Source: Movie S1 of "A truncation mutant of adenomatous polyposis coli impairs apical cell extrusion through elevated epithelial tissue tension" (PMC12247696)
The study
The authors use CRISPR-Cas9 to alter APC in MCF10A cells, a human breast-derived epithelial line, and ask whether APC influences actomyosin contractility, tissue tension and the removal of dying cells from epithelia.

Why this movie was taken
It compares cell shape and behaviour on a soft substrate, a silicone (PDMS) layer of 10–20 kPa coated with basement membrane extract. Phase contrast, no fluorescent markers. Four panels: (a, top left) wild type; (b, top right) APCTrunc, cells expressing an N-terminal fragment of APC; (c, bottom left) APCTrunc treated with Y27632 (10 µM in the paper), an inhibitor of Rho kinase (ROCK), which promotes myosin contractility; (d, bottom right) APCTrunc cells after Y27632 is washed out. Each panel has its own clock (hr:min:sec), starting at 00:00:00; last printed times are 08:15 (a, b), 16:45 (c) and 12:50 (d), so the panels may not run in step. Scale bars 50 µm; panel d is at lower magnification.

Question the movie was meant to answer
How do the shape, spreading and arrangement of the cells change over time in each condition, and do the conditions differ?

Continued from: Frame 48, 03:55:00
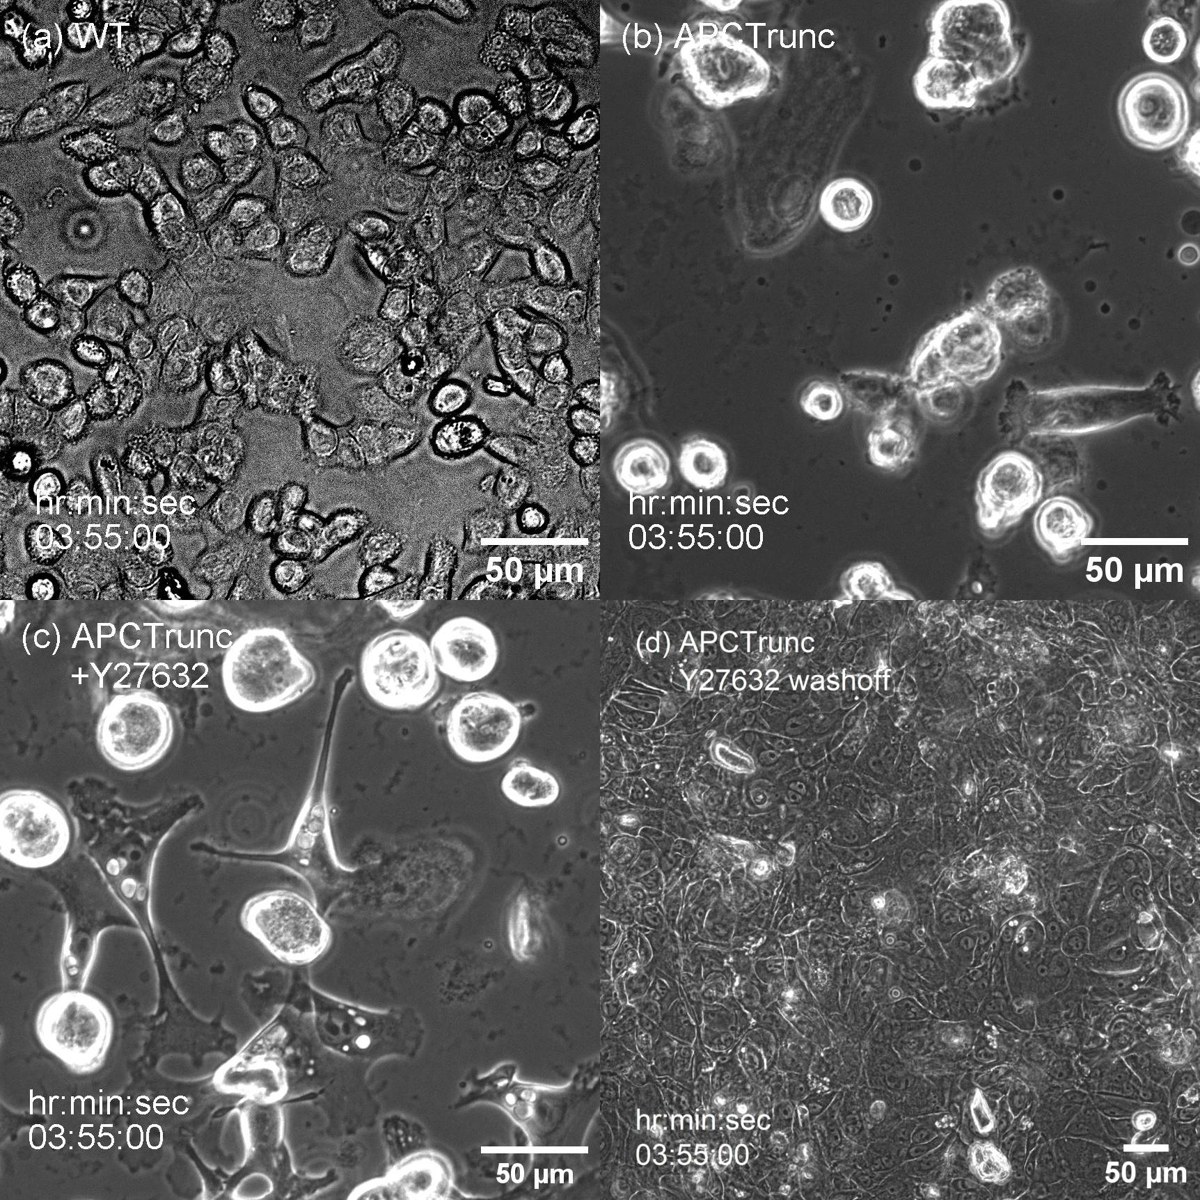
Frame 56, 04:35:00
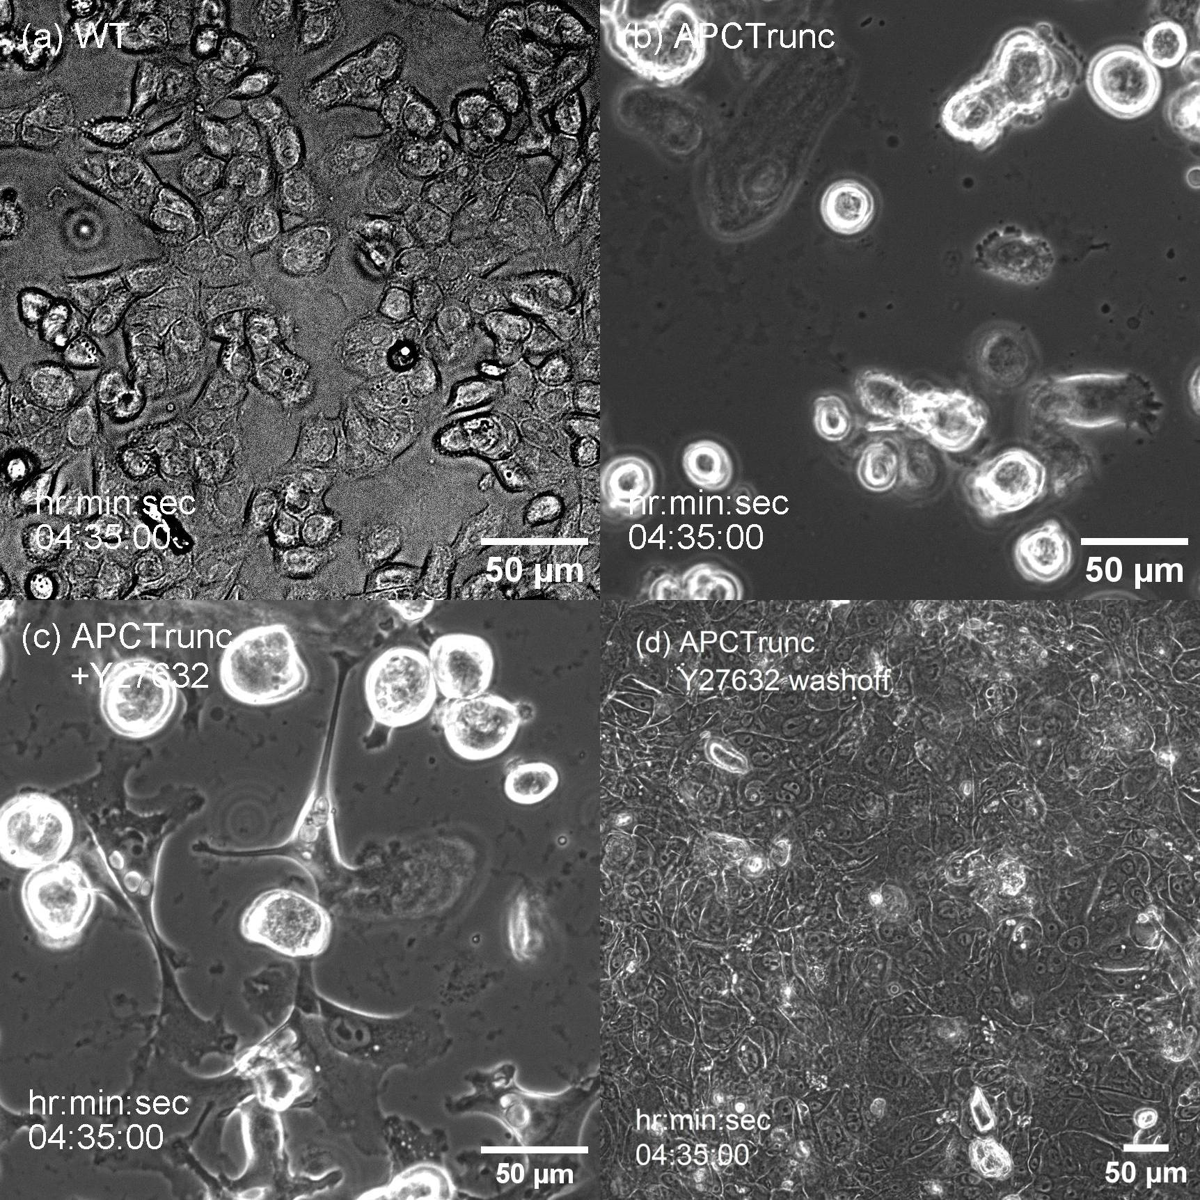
Contraction in untreated APCTrunc cells now separates neighbours as well as compacting them, so their contacts do not hold under every pull. The compact pair loses its link to the two cells beyond it at about 04:10-04:15, then gathers toward the tapered neighbour on its other side. The released cells also part by 04:30; the knobbly one briefly thickens, then flattens again, so it remains able to adhere and spread. Actomyosin tension probably exceeds weak or immature junctions, though active crawling apart could contribute. The two-ended bar also yields, losing the ruffles at its inner end and shortening.

With Y27632, a small spread cell bridging a large round cell and the branched cell lets go of the matrix and shrinks to a ball between about 04:05 and 04:15. It hauls the round cell about 50 µm toward the branched cell as it does so. APCTrunc cells therefore keep enough contractility under ROCK inhibition to round up abruptly, although a loosely attached partner would need little force to move. Other long arms persist.

Wild-type cells flatten further into broader connected patches without compacting; the washout layer shows no clear contraction.

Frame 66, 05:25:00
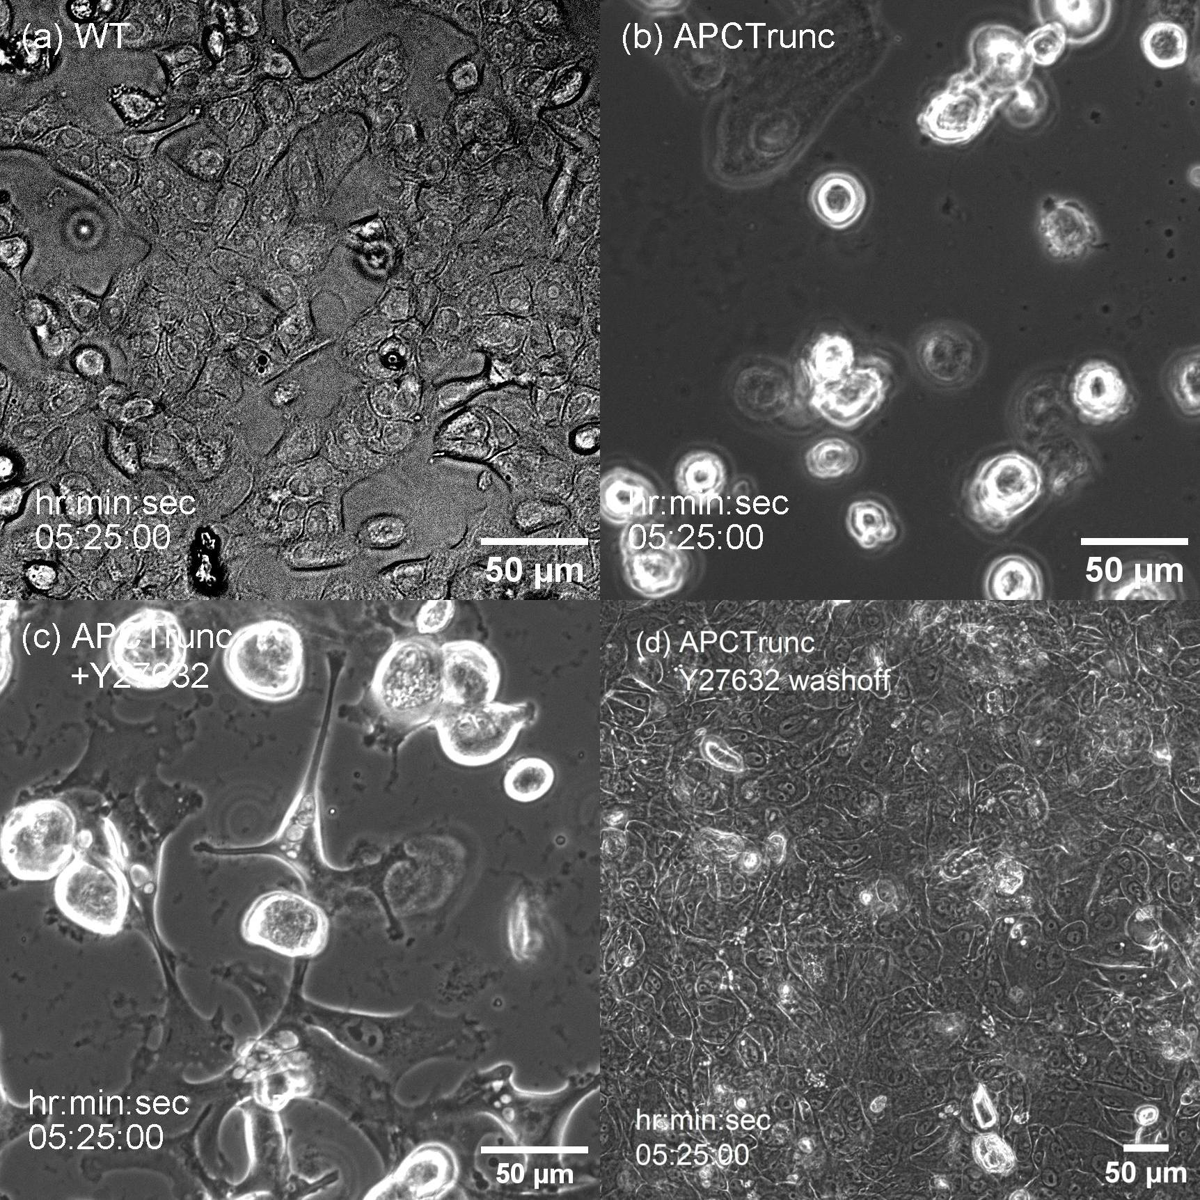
Wild-type and APCTrunc cells now clearly diverge. Wild-type cells spread and join into broad, thin sheets with visible nuclei and smooth-edged gaps, so matrix adhesion and cell contacts appear to withstand contraction on this soft substrate.

Untreated APCTrunc cells continue to round. The two-ended bar pulls in its remaining ruffled end and becomes a thick, haloed ball between 04:35 and 05:00, uncovering a thin cell beside it. The tapered cell rounds against the compacting pair, while two small rounded cells below lose contact with the group. The knobbly cell also narrows again, so its re-spreading was temporary. Excess actomyosin tension, weak adhesion or both could explain this; the large flat cell shifts about 25 µm but stays thin, so retraction is not universal.

With Y27632, clustered round cells begin extending knobbly protrusions and the central branched cell adds a lobed arm, while older arms persist. This supports ROCK-dependent tension as a driver of compaction. The washout layer shows no clear contraction.

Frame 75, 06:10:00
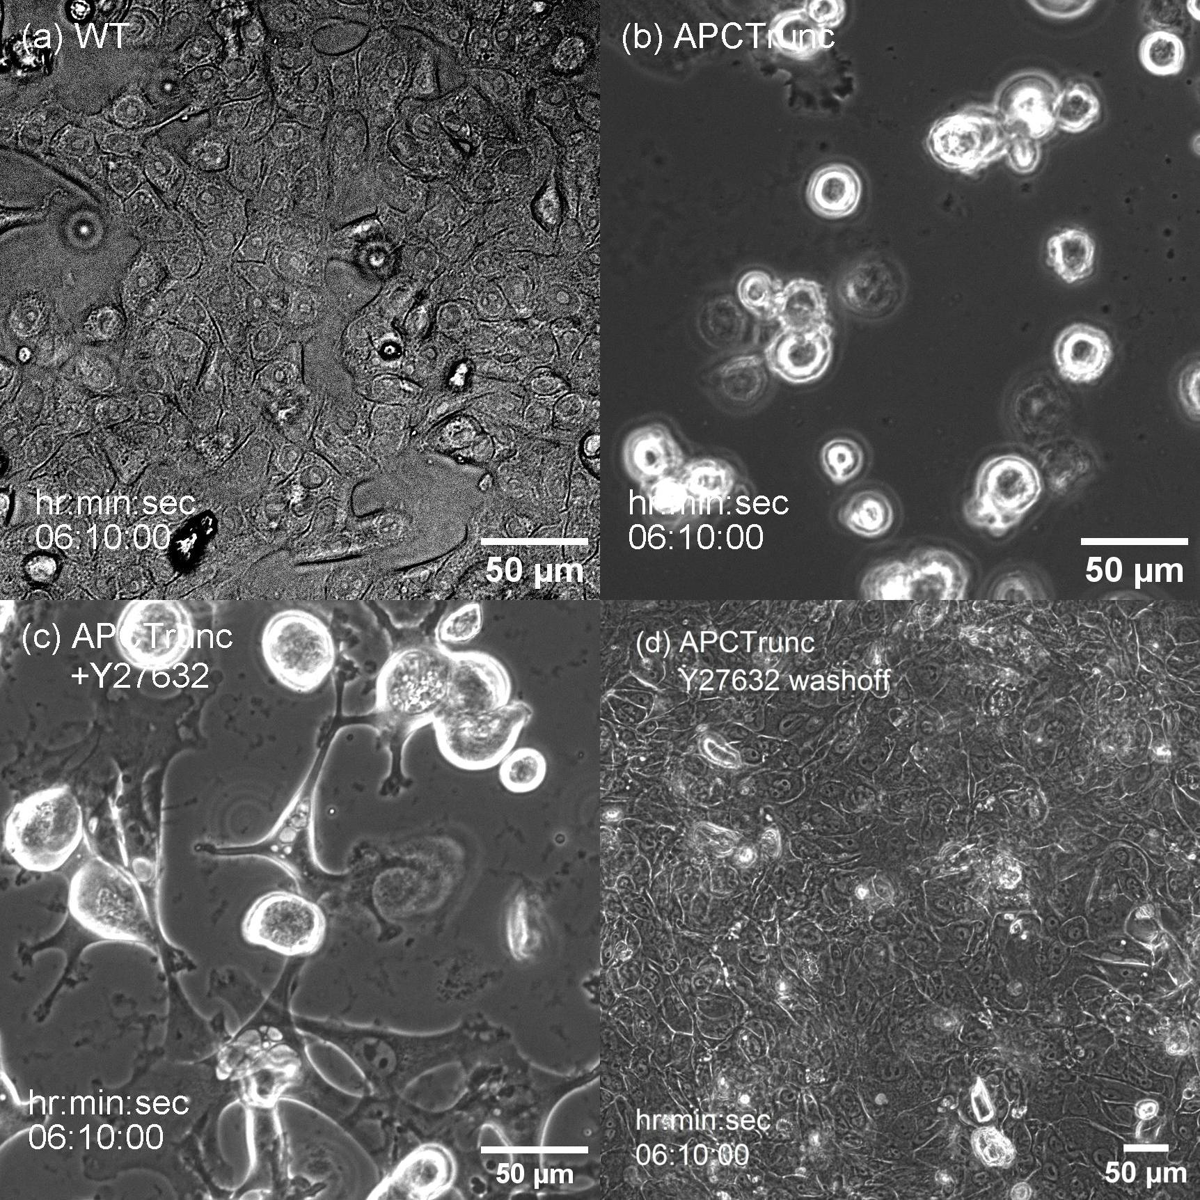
Untreated APCTrunc cells are shifting from retracting to holding themselves as tight, rounded bodies, whereas wild-type cells close much of their remaining open space as a flat sheet. In the compacted APCTrunc group, two neighbours become distinct balls by about 05:50, and the upper one then shows a small round lobe or separate body. The knobbly cell rounds by 05:40-05:50, and an isolated cell briefly forms knobs that subside by 06:10. These are probably pressure-driven blebs from a tense cortex, although dying cells also bleb. The large flat cell does not round: it jumps about 35 µm between 05:40 and 05:45 and has mostly slid out of the field by 06:00, still thin. It probably loses grip on one side and is pulled by cells beyond the field, though crawling is possible. From about 06:00 other cells enter beside it, one pushing a broad, ruffled skirt ahead of a thick body, so spreading is not wholly lost.

With Y27632, a round cell becomes a teardrop with branched arms, and the branched cell's long process turns to meet the upper cluster. Thick bodies can therefore still begin spreading hours later, strengthening the link between ROCK activity and failed spreading. The washout layer shows no clear contraction.

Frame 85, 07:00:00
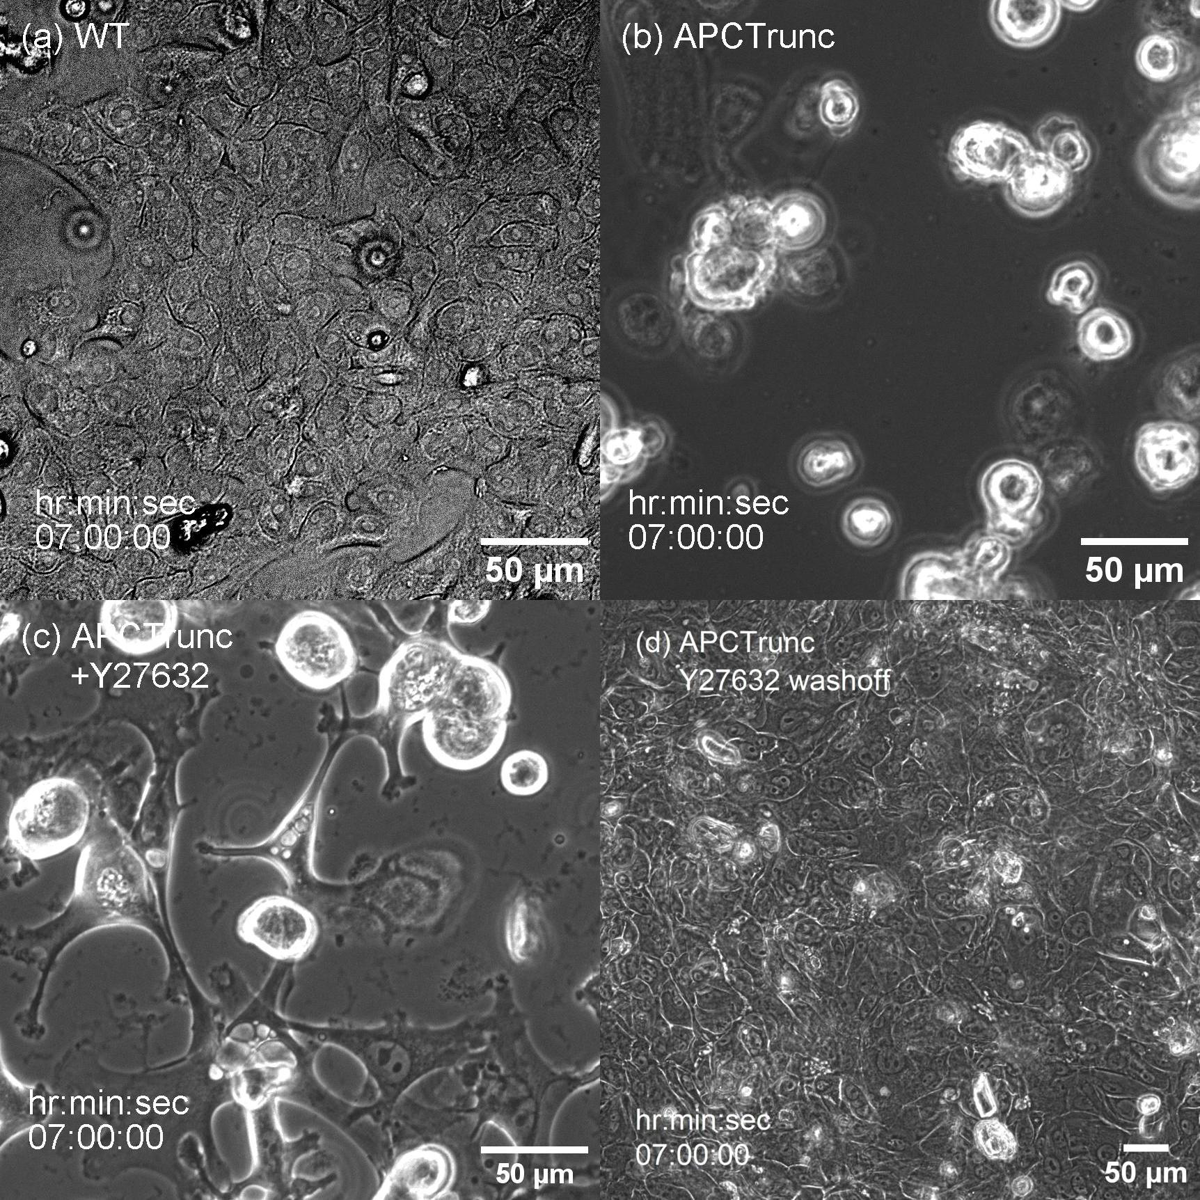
Untreated APCTrunc cells are now mostly a mobile population of rounded bodies, whose contacts form, stretch and break while wild-type cells approach confluence. In the central APCTrunc group, the two larger balls merge into an elongated mass by about 06:35, then shorten into a compact clump by 07:00. The cell with the ruffled skirt reaches the isolated ball, which is drawn about 19 µm toward it by 06:20. The skirt then narrows into long, taut processes that tether the ball from 06:25 to 06:50; as the ball moves away to the clump the tether disappears, and the ball abuts the clump. These cells therefore keep some adhesion, protrusion and pulling ability, so rounding need not mean death. Tension across cell contacts probably exceeds grip on the matrix, although loosely held cells could also be dragged or drift together.

Wild-type cells seal the central gap and shrink the lower one to a smooth oval, extending over matrix while staying joined. With Y27632, the teardrop cell loses its thick, haloed body by about 06:45 and becomes a flat, concave-sided cell held between arms, completing the late spreading begun earlier. The washout layer shows no clear contraction.

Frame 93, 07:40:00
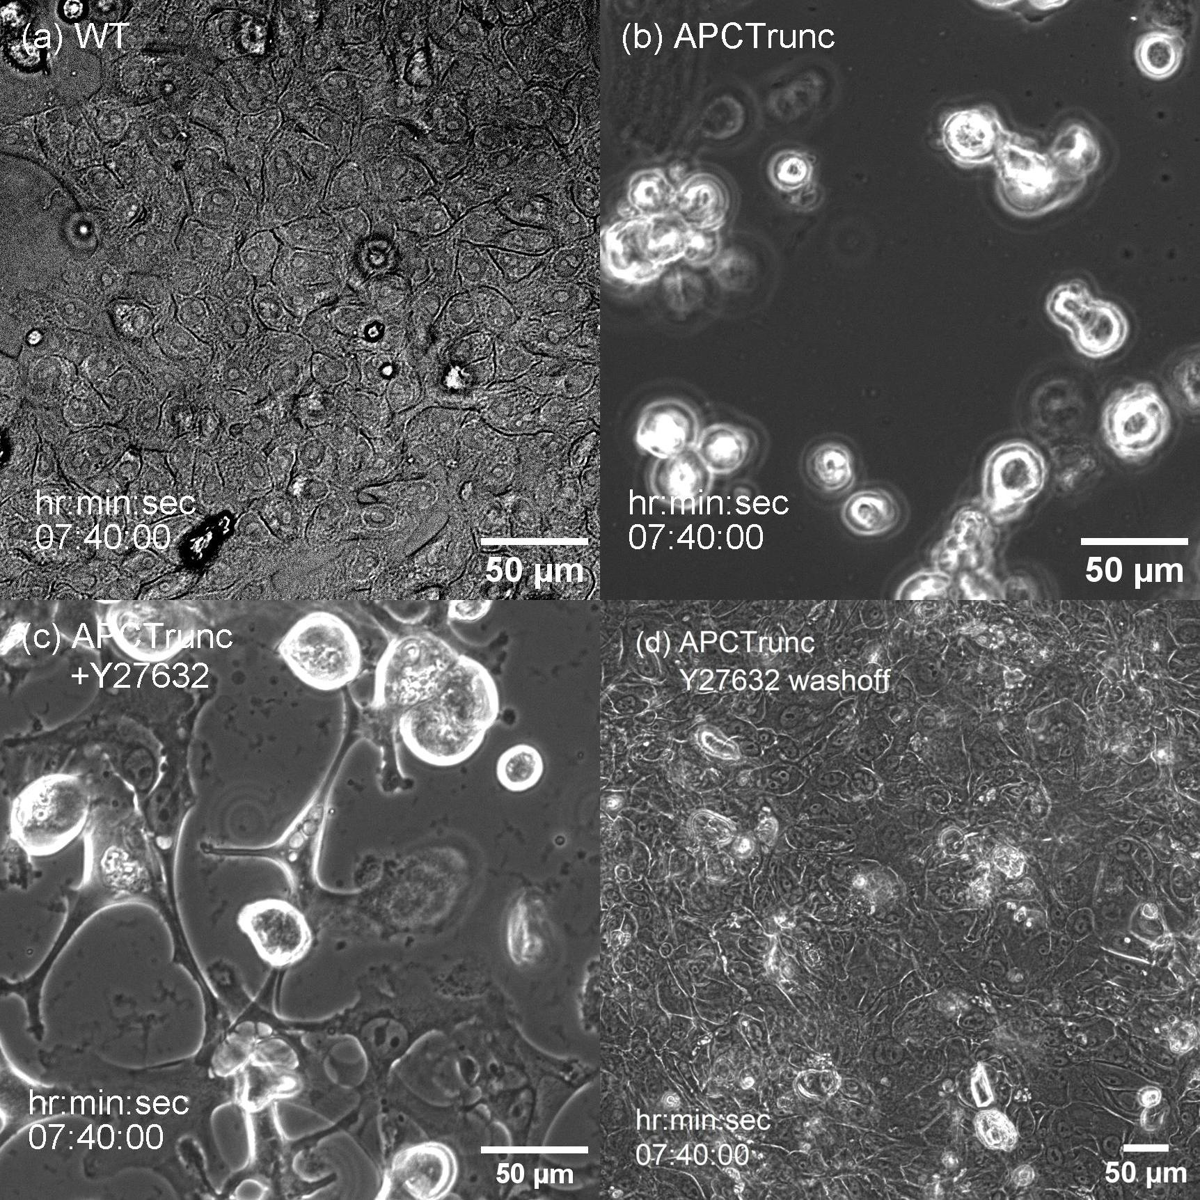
Untreated APCTrunc cells can still grip one another, but they hardly re-spread on the matrix. Two adjacent balls come into contact by about 07:15 and stay joined as a dumbbell. Another pair approaches at 07:20 but stays distinct, so not every encounter makes a lasting contact. In the upper trio, a neck narrows beside one ball while its partners draw into a bent mass, suggesting tension across the contacts. The central clump travels about 35 µm yet resolves again into separate rounded lobes; because other cells barely move, uniform drift cannot explain this. Strong cortical tension probably keeps each cell round, although weak adhesion would do the same.

Wild-type cells stay flat and joined with little further closure. With Y27632, the concave cells keep their arms, while clustered round cells press into a more unified outline without flattening. The washout layer remains continuous, but by 07:15 a bright-edged oval profile appears, and nearby linear cells seem to converge on a bright focus. Both could be early local contraction, but neither is conclusive.

